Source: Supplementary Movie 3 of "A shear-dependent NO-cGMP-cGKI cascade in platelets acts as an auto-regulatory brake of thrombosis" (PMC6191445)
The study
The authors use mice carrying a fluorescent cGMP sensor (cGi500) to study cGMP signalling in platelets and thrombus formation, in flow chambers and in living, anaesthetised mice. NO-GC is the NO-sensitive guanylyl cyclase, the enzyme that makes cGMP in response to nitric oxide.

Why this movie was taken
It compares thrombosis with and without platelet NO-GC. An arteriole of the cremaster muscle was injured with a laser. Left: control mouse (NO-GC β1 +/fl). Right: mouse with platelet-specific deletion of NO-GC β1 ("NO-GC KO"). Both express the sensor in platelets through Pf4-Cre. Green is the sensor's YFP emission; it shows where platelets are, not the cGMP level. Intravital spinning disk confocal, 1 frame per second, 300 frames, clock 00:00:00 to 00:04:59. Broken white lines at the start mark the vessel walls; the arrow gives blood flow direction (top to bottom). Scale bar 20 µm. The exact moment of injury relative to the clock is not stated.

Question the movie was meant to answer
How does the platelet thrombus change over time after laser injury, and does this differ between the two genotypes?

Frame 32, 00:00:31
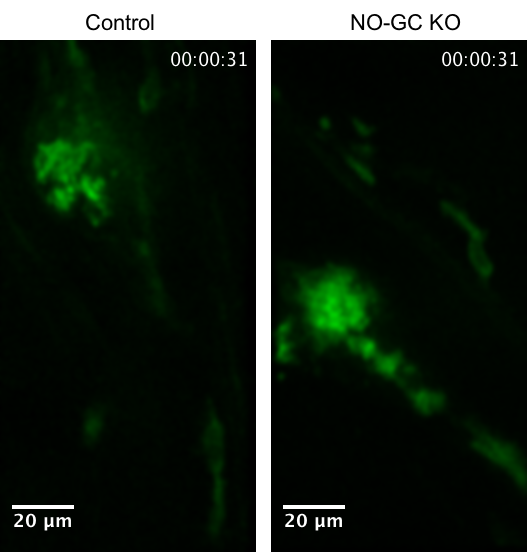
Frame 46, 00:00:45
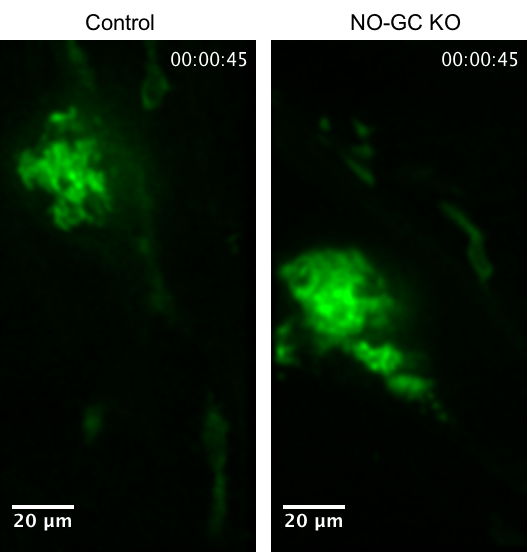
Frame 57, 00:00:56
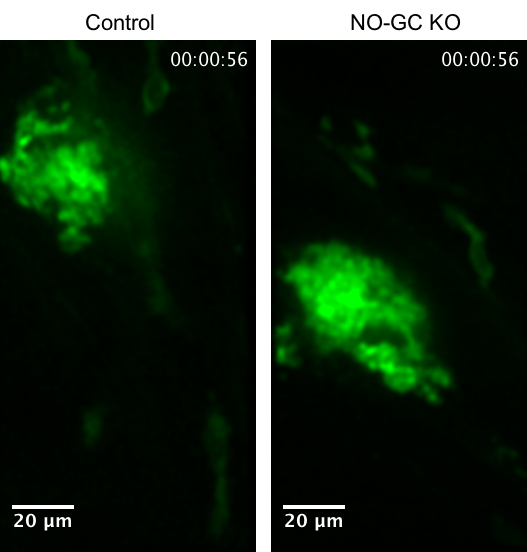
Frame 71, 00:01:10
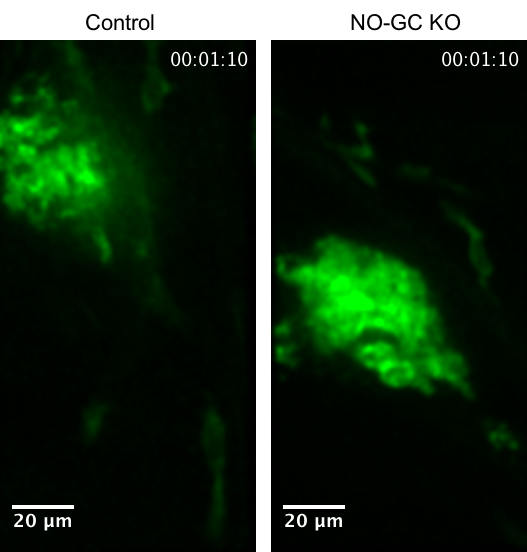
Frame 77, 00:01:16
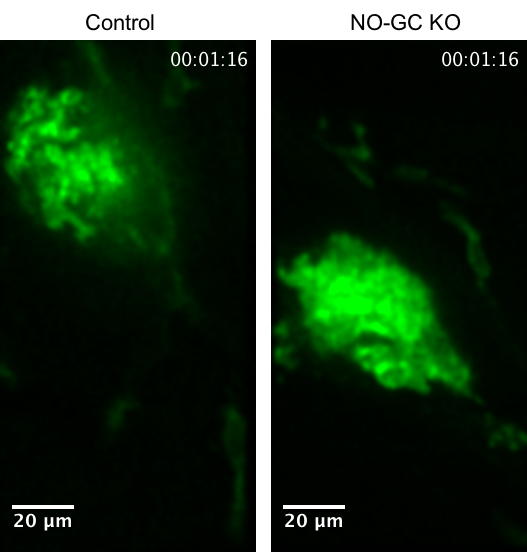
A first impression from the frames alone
A platelet patch is reeled upstream by about 15 µm while its neighbour hardly moves, then it stops. Seen: comparing close-ups, the second patch moves roughly 12 µm toward the main mass between 0:31 and 0:56 (about 0.5 µm/s). It then slows, reaching about 15 µm in total by 1:25. The first patch moves only a few micrometres and the opposite resident cell is nearly still, so the segment between the patches shortens. Established: platelets contract through actomyosin, and cGMP signalling can restrain platelet contraction. Inference: a thin platelet string is pulling against flow and stalls once compacted. That would be directed early contraction inside a living arteriole, in platelets without the cGMP brake. Local wall contraction, or platelet addition and loss shifting the patch outline, could mimic it.

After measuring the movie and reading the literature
Platelet clump moves upstream as its tail tears
In one injured mouse arteriole, a small platelet clump strung along the wall moved about 10 micrometres against the blood flow in 24 seconds and then nearly stopped, starting at about the time that platelets trailing downstream of it were tearing away; what pulled it is untested.

Seen in 1 of 1 knockout thrombus; its cause is untested, because no movie includes a myosin block, a wall label under the patch or a flow measurement.

After laser injury the thrombus grows from one point on the arteriole wall, and platelets line up downstream as a chain: a first patch, a second patch and a looser trailing segment. The reader saw the second patch move upstream, and that is right. Tracking gives 10.2 µm (SD 0.5 over 27 tracking choices) in frames 32-56 and 12.5-14 µm by frame 86, slightly below the reader's 12 and 15. The kymograph shows continuous tracks. Motion is graded: the first patch moves 1-3 µm, the second 10, a tail bead 16. The gap between the patches falls from 16.9 to 8.6 µm, while landmarks do not follow. So a chain of platelets shortened against the flow. Two results weaken the exact distance: a fixed template failed to follow the patch, and the patch gained platelets as it moved.

The stills missed the context. The trailing segment slides downstream from about frame 24, and most of it is lost between frames 36 and 37. The second patch sits still until frame 32, jumps 1.6 µm in one second, then runs at about 0.5 µm/s and slows near frame 50. A chain stretched by drag could recoil like this when its load tears away. But the start leads the bulk loss by four seconds, and a later tail loss (frames 92-96) brings no obvious reeling in the kymograph. Shortening below the earliest tracked gap (13-15 µm) favours some active contraction, unless the chain formed under tension. Exponential and broken-line fits are equally good, so recoil and contraction are not separated.

The cGMP link has no support: one knockout thrombus, and one control that formed no comparable chain. Independent repeats: 0 of 3 movies; Movie 4 shows the same recordings, and Movies 1 and 2 offer no equivalent.

Fig. 4a shows the chain at 30 s and the merged thrombus at 60 s without marking or measuring it; the searched text and supplements do not mention it, but supplementary figures were not viewed. Contracting aggregates under flow are measured in vitro (PMC6416331), and stretching, contraction and embolisation of laser thrombi are described in vivo (PMC10771506). What remains new is one tracked in vivo example.

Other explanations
1) Passive elastic or viscoelastic recoil alone, after shedding or because the growing main thrombus shelters the string from flow: ~25%. For: jump, saturating course. Against: shortening below the earliest tracked gap, though the string may have formed under tension. 2) Mainly active contraction, with shedding incidental: ~12%. For: sustained movement, onset before the bulk loss. Against: about 8-12 s of no movement followed by a sudden jump. 3) Local wall shortening: ~6%. Against: steep gradient within 20 µm; a same-wall patch upstream moves <=1.4 µm. For: no label beneath the moving patch; a downstream same-wall platelet cluster moved -2.1 µm in frames 61-71 before another tracked there moved +2.9 in frames 74-82. 4) Platelet addition and loss, tilt or focus change as the main cause: ~7%. Against: continuous texture, frame-to-frame NCC >=0.92 in 14-px windows, stable to seed. For: patch area grows strongly and the fixed template fails. 5) Stage drift or splice: excluded as the cause by the landmark tracks.

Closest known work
Nearest: PMC6416331 (opened, passages): platelet aggregates forming in flowing blood bridge a rigid block and a flexible post and deflect it by contraction; inhibitors of myosin reduce the force. Same: an aggregate bridging two points shortens under flow. Differs: human blood, microchannel, force measured. PMC10771506 (opened, passages): laser-injury thrombi in mouse cremaster arterioles grow, stretch, contract and embolise. Same model and processes; differs in analysing boundaries and transport. PMC10877441 (opened, passages): myosin IIA inhibition removes platelet traction force; mechanism only. Not opened beyond the abstract opening: PMC5813033 (NO/PKG reverses platelet stress fibres through RhoA), PMC7596481 (clot shrinkage at high shear). Left as new: one tracked in vivo example of a wall-lying platelet string shortening against flow, close in time to loss of its tail.

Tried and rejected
Stage drift as cause (landmarks). Pure outline change as the main cause (27-choice tracking and kymograph), though a partial share remains. Fixed-template matching from frame 32: disagreed with the track; neighbours resemble the patch and it changes shape and brightness, so I rely on frame-to-frame tracking. Recoil versus contraction by curve shape: not decisive. Movie 4 as a repeat: rejected, same recordings. Patch 1 before frame 32 differs by tracking seed (-1.4 versus -3.2 µm), so the early gap is a range.

